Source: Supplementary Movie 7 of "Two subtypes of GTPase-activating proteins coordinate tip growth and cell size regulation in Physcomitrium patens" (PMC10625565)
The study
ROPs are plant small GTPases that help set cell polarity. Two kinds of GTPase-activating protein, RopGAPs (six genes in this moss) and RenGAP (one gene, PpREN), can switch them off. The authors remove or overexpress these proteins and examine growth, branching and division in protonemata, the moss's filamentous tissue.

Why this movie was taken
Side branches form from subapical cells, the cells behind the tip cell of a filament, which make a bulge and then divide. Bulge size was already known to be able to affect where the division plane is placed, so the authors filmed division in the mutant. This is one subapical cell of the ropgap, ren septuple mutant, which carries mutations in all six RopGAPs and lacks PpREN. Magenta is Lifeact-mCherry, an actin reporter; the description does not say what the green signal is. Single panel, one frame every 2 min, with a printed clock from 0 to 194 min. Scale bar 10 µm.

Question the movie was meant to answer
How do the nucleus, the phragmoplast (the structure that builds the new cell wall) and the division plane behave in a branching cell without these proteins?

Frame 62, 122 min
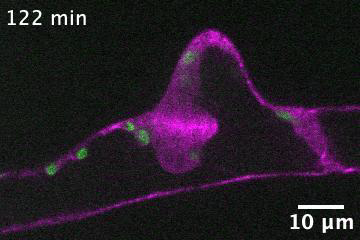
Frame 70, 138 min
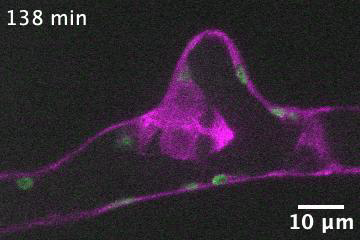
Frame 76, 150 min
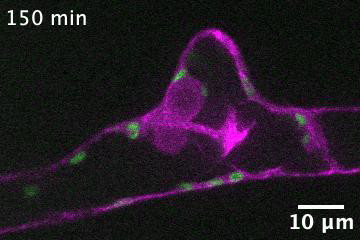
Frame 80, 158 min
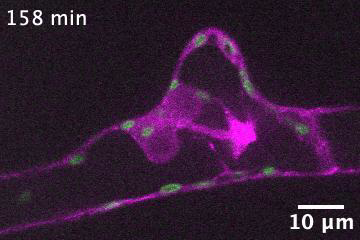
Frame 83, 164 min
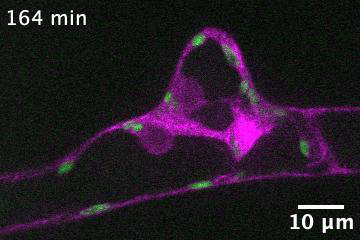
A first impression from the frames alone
Strands to the opposite wall keep returning to nearly the same cortical patch for over an hour. Frames: thin strands link the division site to the opposite wall at 120-126, 144, 150, 158-164 and 176-184 min, and faintly at 194 min. From 120 min their wall ends fall within roughly 5 µm of one another although the phragmoplast itself moves, and chloroplast-like bodies often sit there. An earlier strand at 110 min lands farther back. The lower point of the Lifeact mass faces this patch until the core shrinks. Inference: this may be a second, losing attachment site or a stable anchor that balances the far-base pull, so the cell may face two candidate planes, one across the branch neck and one across the parent cell. A passive transvacuolar strand is also possible.

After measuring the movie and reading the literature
Strands revisit one wall region during cytokinesis
In one dividing moss cell, thin actin-labelled threads repeatedly reached one 9-micrometre stretch of the opposite wall; they look like ordinary cytoplasmic strands, and nothing in the movie shows that the stretch is a rival division site, though no test of cause was possible.

The decisive tests of cause are missing: no division-site marker, no 3D stack, no cut strands, and no comparison of edge speed with and without a strand. What follows describes one mutant cell.

Its phragmoplast attaches at the left side of the bulge base and grows rightward across a large vacuole. The reader saw thin strands to the opposite wall and asked whether their feet mark a second, losing attachment site.

The strands are real. On a straightened wall, 24 of 39 frames from 118 min contain a near-wall Lifeact peak, though some later peaks are chloroplast rims and 15 frames have none. Fifteen hand-read feet span 8.7 µm, while strand origins span 18.7 µm; twelve of the fifteen have a detector peak in the same frame. Feet lead the origin early and trail it late. The recurrence is genuine, but looser than 'roughly 5 µm', and all automatic peaks together span 15 µm.

Three facts weaken the two-plane reading. First, at 118-130 min the strand leaves the lower daughter nucleus, not the phragmoplast. Second, feet slide 7-9 µm each way and at least two other strands end elsewhere. Third, a comparable tether joined the nucleus to this wall before mitosis, and the one wild-type cell in Fig. 5d shows a strand or cytoplasmic bridge to the opposite wall in four of four panels.

Some results go against my own reading. The clear pre-mitotic tether lands outside the patch. The region was empty at 92-116 min, so no cytoplasmic pad persisted throughout. No wall chloroplast was found at 118-130 min, although later feet lay within 3.5 µm of one at 10 of 11 times. The wall may be slightly brighter at the patch around 140-165 min, which I did not test. Steadier feet imply some hold on the wall.

The paper does not discuss these strands in the passages I retrieved, but prints them unmarked in three mutant panels. The nearest paper opened shows actin spanning phragmoplast edge and cortex in moss, and myosin VIII at the branch neck before mitosis. What is new is only the measured recurrence on the opposite wall in one cell.

I favour ordinary cytoplasmic strands with slowly sliding feet (0.7). A mechanical tether (0.13) and a geometry or focus effect (0.1) remain open; a competing division plane is least likely (0.07). None of the three other movies opened shows cytokinesis, so repetition and mutant specificity are untested beyond the one printed wild-type cell.

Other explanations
1) Second, losing division site (the reader's reading). Seen for: clustered feet; the lower point of the mass faces the wall. Against: the first strands leave the daughter nucleus; feet drift 7-9 µm; comparable bridge in the one wild-type cell; in branching cells myosin VIII marks the neck before mitosis. Wall Lifeact at the patch was only inspected in the kymograph, not tested, and looks slightly brighter there at about 140-165 min, which may be chloroplast-associated cytoplasm or may count for this rival. Not tested with a marker. 0.07.
2) Active tether that holds or steers the free edge without being a division site. For: straight strands, feet steadier than origins, late lag. Against: gaps (15 of 39 frames without a peak). Needed tests, edge speed against strand presence and cutting, were not run. 0.13.
3) Geometry/focus: only part of the wall lies under the mass, and one plane (inferred) may cut a cytoplasmic curtain. Explains part of the clustering and gaps, not the late lag. 0.1 as sole cause.
4) Chloroplast bleed-through: rejected for 118-130 min (no wall chloroplast in 4 of 4 times); it or chloroplast-rim cytoplasm does contribute to later detector peaks.

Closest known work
Nearest opened: PMC4171706 (passages). Same: Lifeact-labelled actin spans the gap from phragmoplast edge to cortex in moss; in branching cells Myo8A-GFP marks the neck cortex before mitosis. Differs: bridges reach the real division site, in apical/protonemal cells; no strands to the opposite parental wall and no foot tracking in the passages read. PMC7961494 (passages): review saying cytoskeletal bridging between division zone and apparatus is known in moss and diverse other plants. Not opened, listing only: PMC9072379 (spindle motility skews the division site in moss), PMC11234383 (TAN1 recruited to aberrant fusion sites in maize), PMC1190192 and PMC4411111 (vacuole structure, transvacuolar strands). LEFT AS NEW: only the measured recurrence of strand feet on the opposite wall in one cell.

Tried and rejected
Automatic least-cost tracing: failed in many frames after 136 min. A fixed 5-µm patch: rejected (8.7 µm by hand; 15 µm for all automatic peaks, chloroplast rims included). Strands always from the phragmoplast: rejected for 118-130 min. Permuted-lag null: P near 0, but lags carry the time trend and geometry limits the feet, so it is not counted as evidence. Movies 1, 5 and 6 as controls: no cytokinesis. Not run: significance of chloroplast proximity, wall-intensity test at the patch, edge speed against strand presence.

